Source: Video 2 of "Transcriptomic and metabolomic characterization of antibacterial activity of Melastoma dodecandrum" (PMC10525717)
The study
The authors prepare methanol extracts from the plant, apply them to bacteria, and test effects on growth, viability, membrane integrity, motility and gene expression. They also study the plant's chemistry and metabolic genes.

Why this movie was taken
It shows Pseudomonas aeruginosa (strain PAO1) treated with 1 mg/mL leaf extract; the paired Video 1 shows the control given an equivalent volume of the solvent DMSO. By the paper's microscopy methods, cells settle for 10 min in a poly-L-lysine-coated chamber slide, are washed, treated for 10 min, washed again, stained with LIVE/DEAD dyes and imaged by epifluorescence. It is presumed, not stated, that the movie was made this way. Green is then SYTO 9, a nucleic acid dye that enters all cells; propidium iodide (red) enters only cells with compromised membranes. Whether a red channel is included is not stated. Single field; scale bars 20 µm. There are 29 frames; frame interval and duration are not given.

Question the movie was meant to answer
How much, and in what way, do the bacteria move after exposure to the extract?

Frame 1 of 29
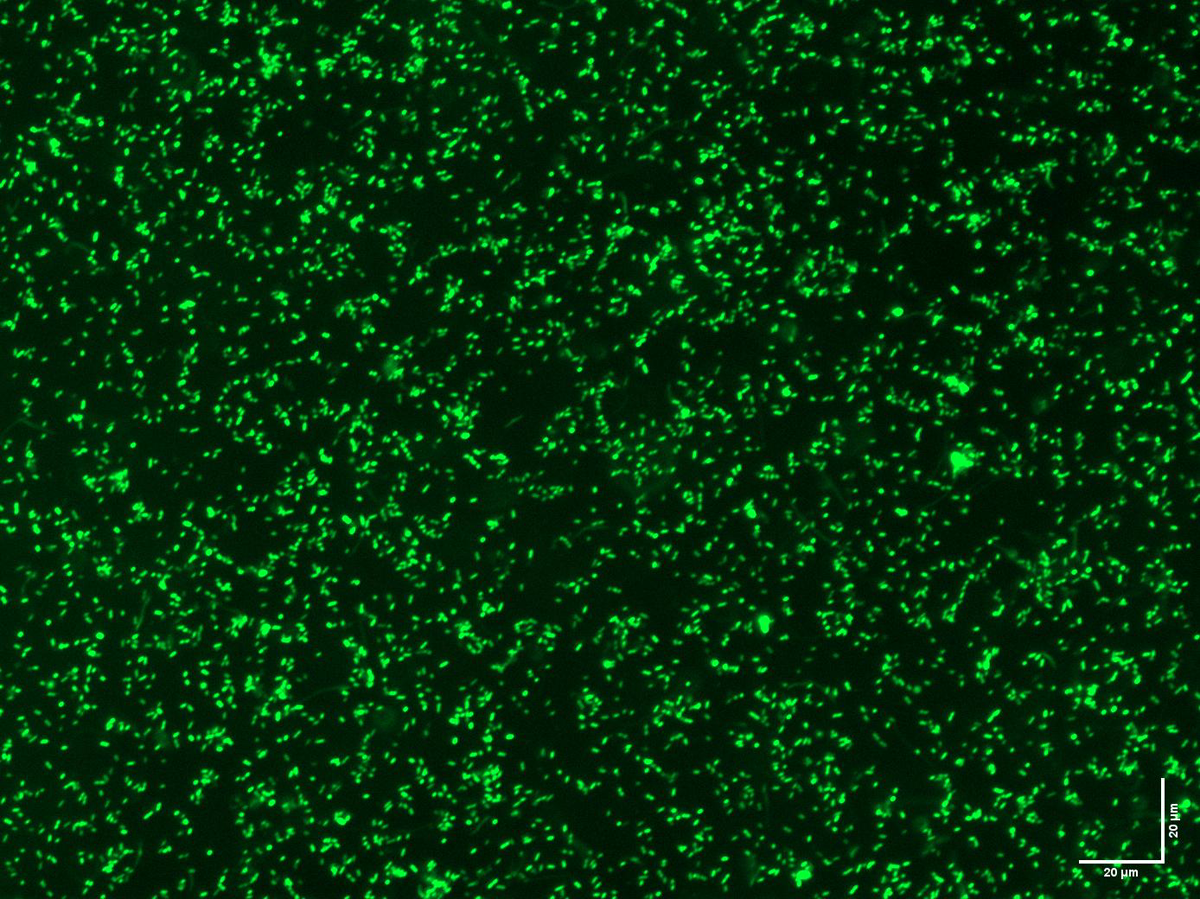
These are *Pseudomonas aeruginosa* PAO1 cells, short rods that normally swim by rotating a single polar flagellum, powered by ion flow across the inner membrane. On surfaces they can also twitch, extending and retracting type IV pili powered by ATP. Movement therefore depends on an energised membrane and working motors, and the extract could impair either. The cells also had time to settle on what is presumably poly-L-lysine, whose positive charge holds their negatively charged envelopes, so a stationary cell may be glued down rather than paralysed.

At this point, after exposure to the extract, most cells form a dense, scattered layer of sharply resolved single rods and pairs, some probably dividing, with a few compact clumps. Their crisp outlines suggest that they moved little during the exposure. Among them are faint, curved streaks many cell lengths long, which may be the smeared paths of cells still swimming; thin filaments or extracellular DNA could look similar, and later frames should separate these, since paths will vanish and reappear elsewhere.

SYTO 9 shows where nucleic acid is, not that a cell is alive. No propidium iodide signal is evident, but without knowing whether that channel is included, I can't call the membranes intact.

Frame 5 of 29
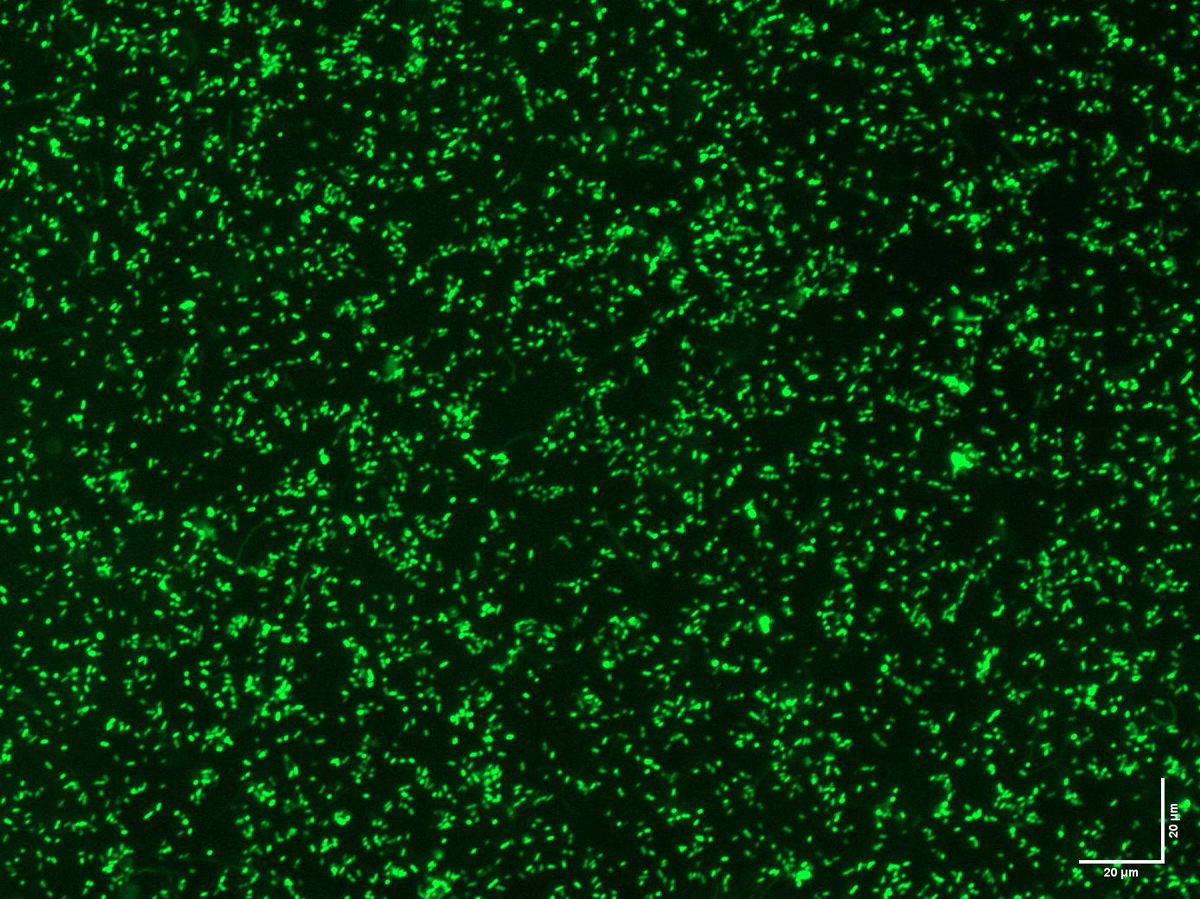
A minority of the PAO1 cells are still swimming after extract treatment, while the great majority stay fixed. The long, faint curved streaks of the first frame have gone, and new ones appear elsewhere, including a tight loop near the lower right edge. This argues against filaments or extracellular DNA and favours cells blurred along their paths during the exposure. In other work, *P. aeruginosa* near glass swims in curves because the rotating body and flagellum interact hydrodynamically with the surface (PMC5155295). Those swimmers therefore probably retain ion-motive force and working motors.

The attached rods keep their positions and neighbours, with no obvious twitching, but adhesion could hold even cells with active motors. A floating aggregate also comes down to the layer. It is blurred in frame 3, moves roughly 20 µm and by frame 4 lies sharply focused beside an attached cluster. One frame later it has moved on about 6 µm, and a compact group of cells about 2-3 µm across remains at the contact site, which was bare of such a group before. The aggregate probably shed these cells onto the adhesive surface, so the layer can still gain cells in clumps. Local flow or the aggregate's own swimmers could have carried it.

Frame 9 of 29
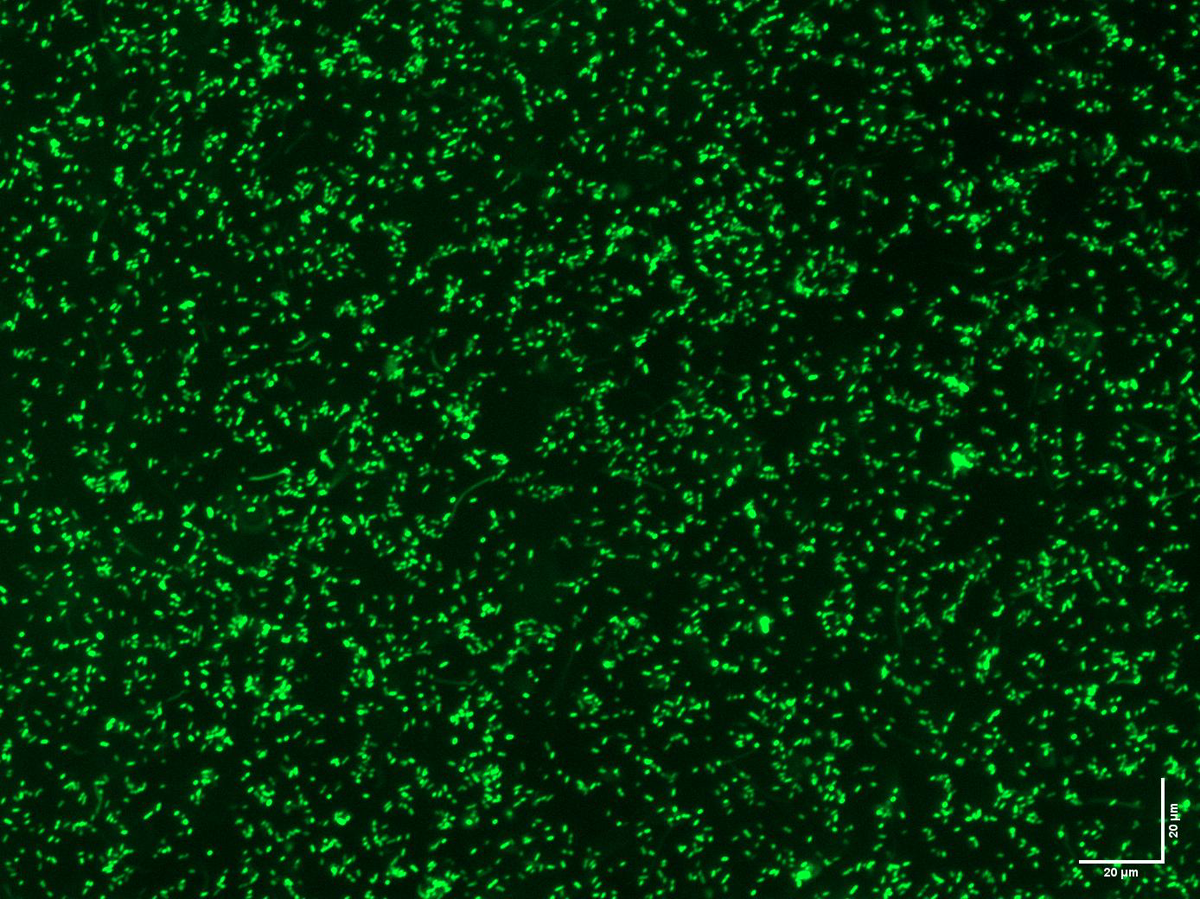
Some PAO1 cells go on swimming after extract treatment, while the attached layer stays put. Fresh curved paths appear in each frame and are gone by the next, and in the current frame they point in many directions, as expected if each cell is driven by its own flagellum. The brighter, shorter paths probably belong to slower cells or cells nearer the focal plane; without the exposure time, path length can't give a speed.

The floating clump behaves differently. It travels nearly 30 µm past the attached clumps, slowing with each frame and blurring as it leaves focus. A smaller body in the left half moves about 10 µm the same way, then defocuses into a ring and nearly stops. This shared direction and slowing favour a waning fluid drift acting on suspended material, so I now think swimming within the clump is less likely than I suggested.

The fixed rods still can't distinguish adhesion from motor failure, and only the DMSO control can show whether swimmers are fewer.

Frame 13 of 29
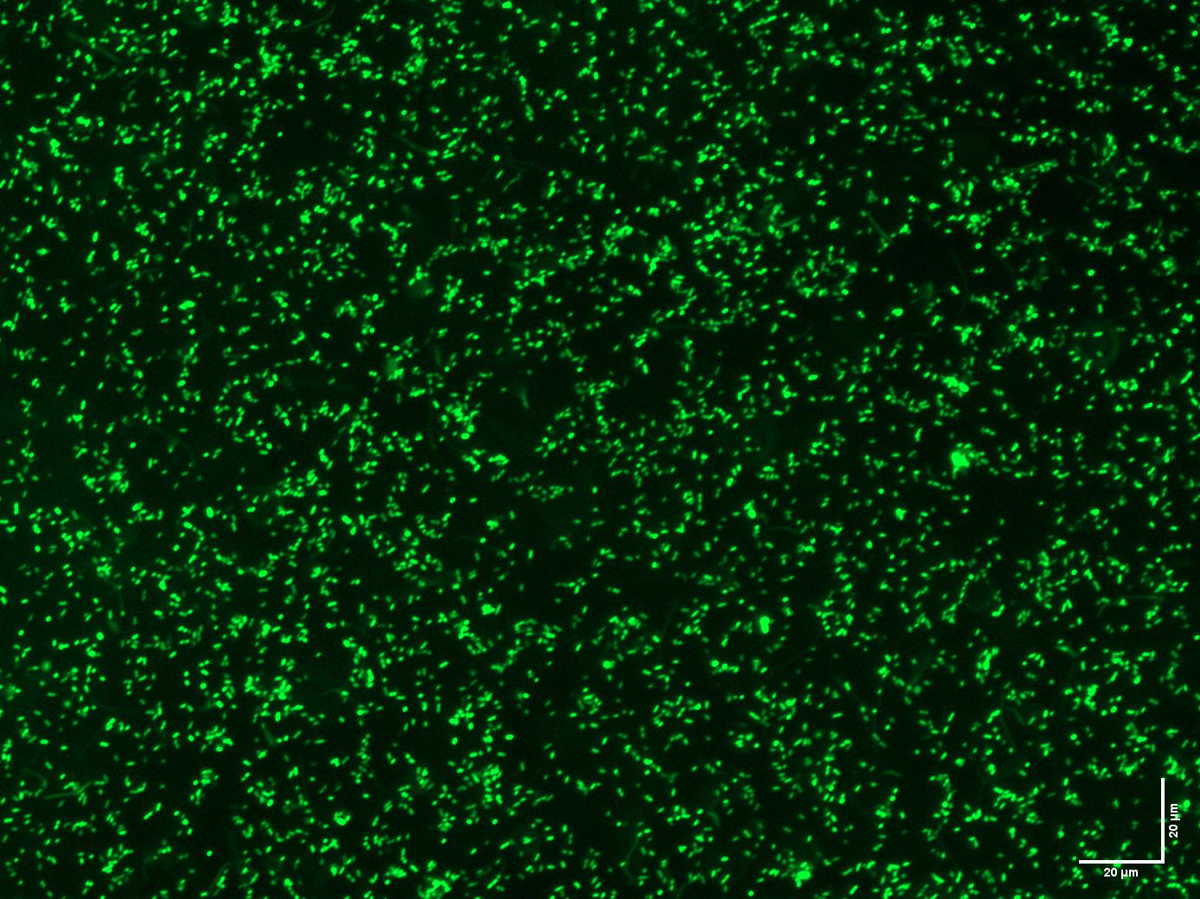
A motile minority of PAO1 persists with no obvious loss of swimming over these frames, so the extract has not stopped every flagellar motor. New faint arcs keep replacing old ones in varied directions, including two crossing near the lower left corner and a short straight path in the upper right.

The attached layer is almost unchanged: only about 1% of isolated rods appear or vanish from one frame to the next, and many of the newcomers last a single frame, as expected for swimmers or loose cells passing through focus. In the left half, a bright comma-shaped body lies over a small attached rod in frame 10, is probably the blurred glow about 8 µm away in frame 11, then is gone. The rod beneath was there before and is still there afterwards, so no attached cell left with it. This is more likely a small aggregate passing the surface, perhaps touching it briefly, than cells detaching from it.

The defocused ring lingers nearby and fades, creeping about 5 µm in the same direction as before. The larger clump, now also a faint ring, creeps on by a similar amount. Both fit suspended material drifting slowly out of focus rather than swimming.

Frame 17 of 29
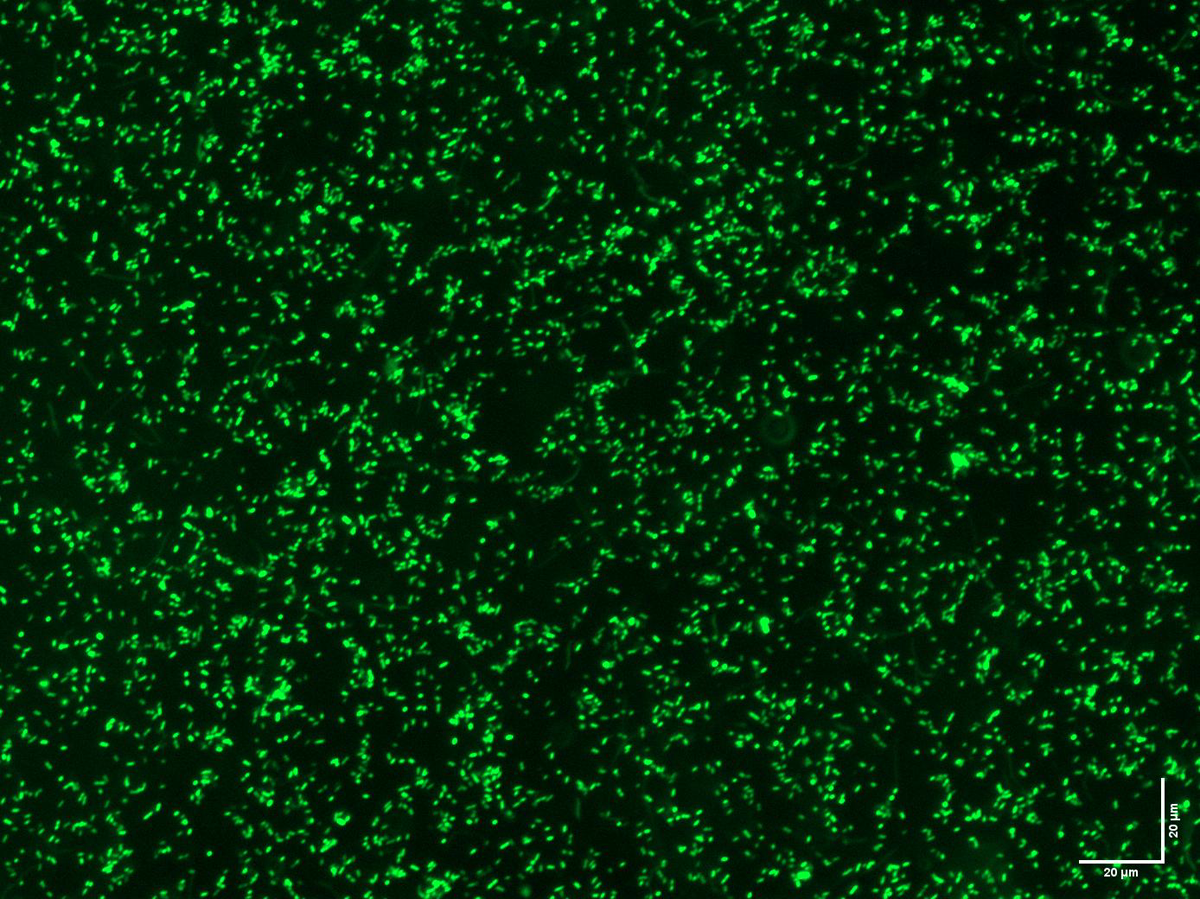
PAO1 motility continues much as before: a small swimming minority moves over an attached layer that keeps its arrangement. New curved paths replace one another in every frame, including an arc beside a dense cluster in the centre-left that is gone one frame later. In the current frame one path in the upper centre has a distinct bend. This may be a swimmer changing direction, but in other work swimming PAO1 mostly reverses, by about 166°, or pauses and goes on within about 27° of its old course (PMC4817248). A bend short of a reversal fits neither neatly, and two overlapping paths could look the same. The continued supply of swimmers suggests that some cells are still sustaining the ion-motive force that drives rotation.

Three suspended bodies behave alike: a ring right of centre, the clump that passed earlier and is now a ring near the right edge, and the ring in the left half. Each shifts roughly 5-8 µm between frames 14 and 17, all in the direction of the earlier drift, and each tightens and brightens. The attached layer stays equally sharp, so the bodies themselves are probably approaching it, perhaps by settling. Flow is therefore still carrying suspended material, but a shared drift cannot produce curved paths pointing in many directions.

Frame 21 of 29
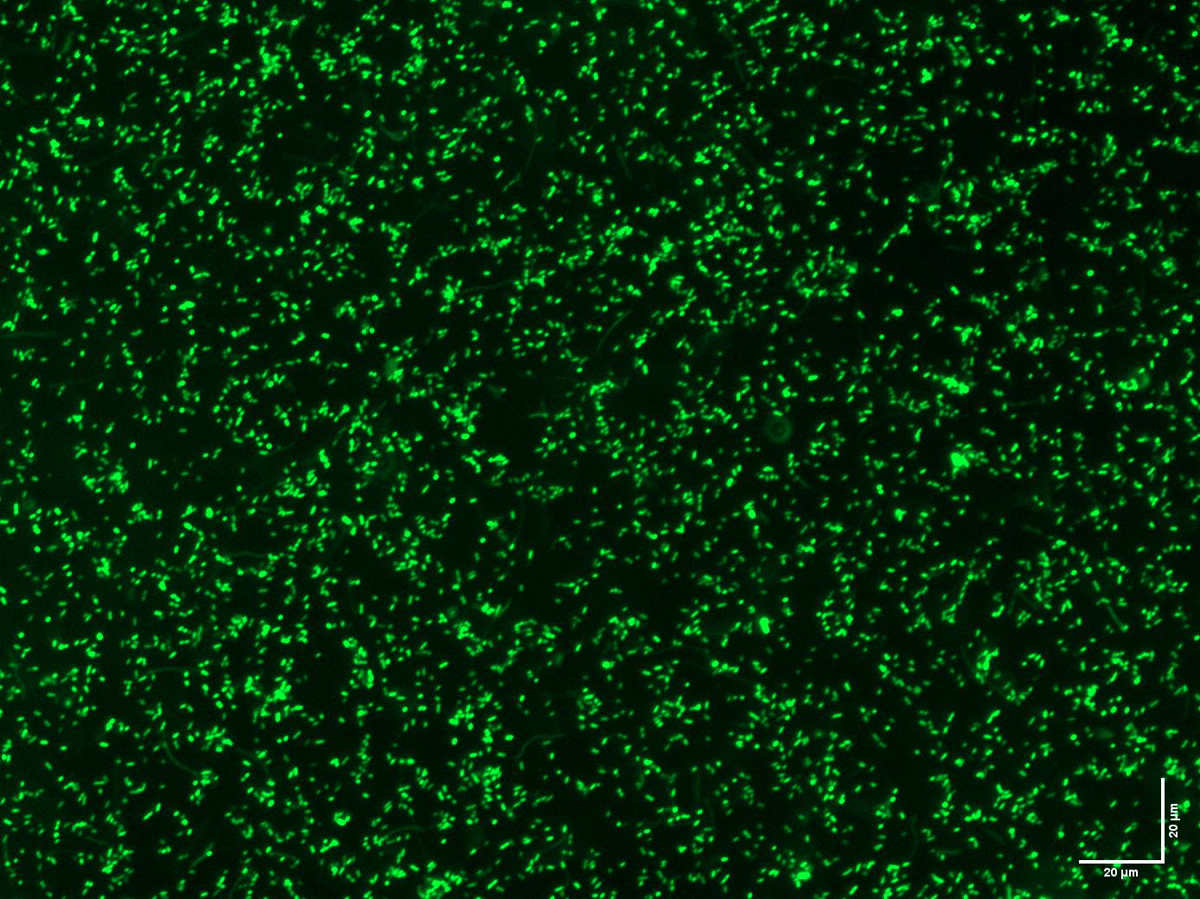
Flagellar swimming continues in the PAO1 minority after extract treatment. Fresh curved paths lie across several parts of the attached layer in the current frame, including an arc at lower left and one at upper centre, with no sign that the motors are running down. Most attached cells keep their places and neighbours.

The suspended aggregates now part company. In the left half, the body that was a ring in earlier frames has come into focus at the edge of a cluster. It then leaves it, moving roughly 16-18 µm between frames 18 and 21, slowing and blurring into a faint ring as it lifts or sinks away. Near the right edge, the clump that crossed the layer early in the movie turns across its former course. It moves about 7 µm while its ring contracts into a bright compact body against an attached cluster. The ring right of centre barely moves.

These aggregates therefore persist, and at least two come near the layer more than once. Uniform drift can't explain three different motions at once; local or depth-dependent flow, or swimmers within the aggregates, might. The left aggregate's departure also shows that coming close to this surface does not always mean sticking to it.

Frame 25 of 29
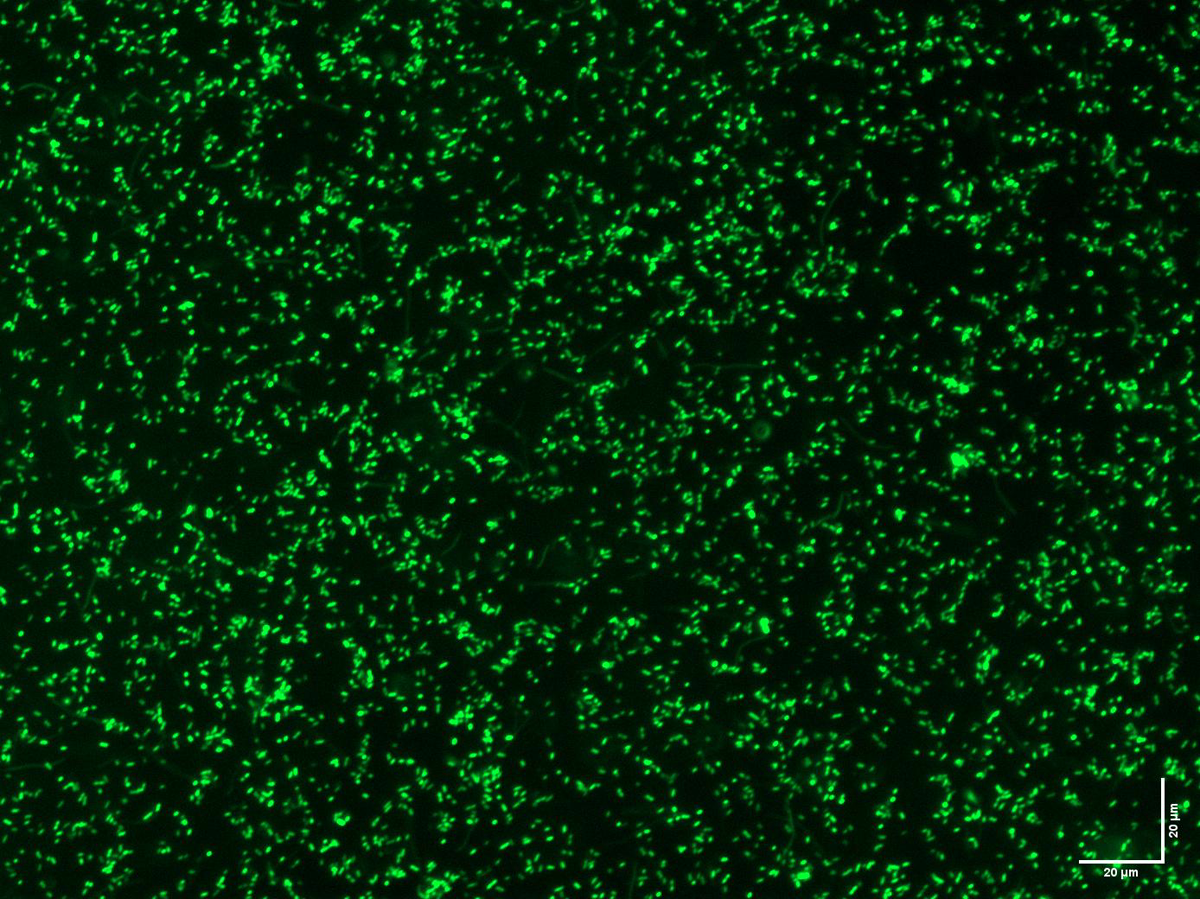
Flagellar swimming persists in the PAO1 minority late in the movie. Every frame brings new curved paths, and in the current one they include an arc beside the ring-shaped group of attached cells and several around the centre, pointing in different directions. The extract-treated swimmers therefore show no obvious loss of drive over the recording, while nearly all attached rods keep their positions.

The suspended body right of centre drifts about 4 µm as its ring tightens and brightens, supporting the earlier idea that it is slowly approaching focus, probably by settling.

The clump near the right edge, which can be followed from its early crossing of the layer, stays beside the attached cluster it reached by frame 21. It is compact and sharp in frame 22, shifts roughly 7 µm around the cluster between frames 23 and 24, then blurs and moves about 4 µm partly back. Its brightness stays similar, as expected of one body rather than several passing through. Steady drift would not readily reverse it. A loose tether to the cluster, or swimmers within the clump pushing it about, would fit better.

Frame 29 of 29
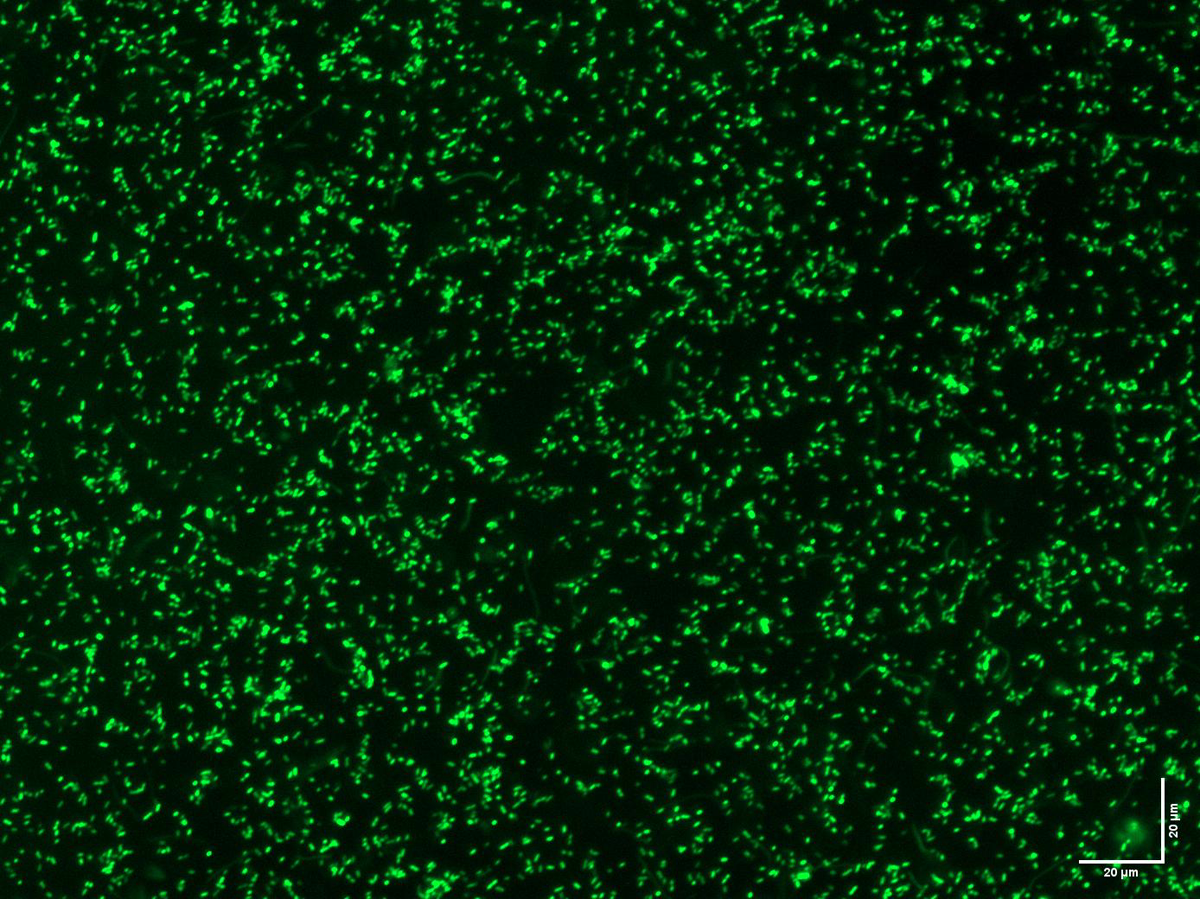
The PAO1 layer ends as it began: most cells stay fixed while a minority keep swimming, so the extract has not abolished flagellar rotation in this population. New curved paths keep appearing, and in the current frame one bends tightly around a small attached cluster in the lower right, while others lie at upper centre and lower centre, far from it. Isolated attached rods that can be followed from start to finish have typically moved less than 0.2 µm, which leaves little room for twitching.

The suspended body right of centre contracts from a ring into a compact spot by frame 27 and then barely moves, which supports slow settling to the layer. Another body in the lower right moves about 16 µm between frames 27 and 29 as it sharpens, so local drift probably continues. The clump near the right edge is gone after frame 25. Only a smaller compact group, perhaps a fragment of it, moves away from there, so any tether to the cluster was brief.

The DMSO control movie makes the extract's effect plain. Swimming paths fill its field, several times as many per frame as here, and fewer cells are fixed. Swimming is therefore much rarer in the treated sample, although polylysine adhesion and motor failure remain possible reasons why the rest are still.

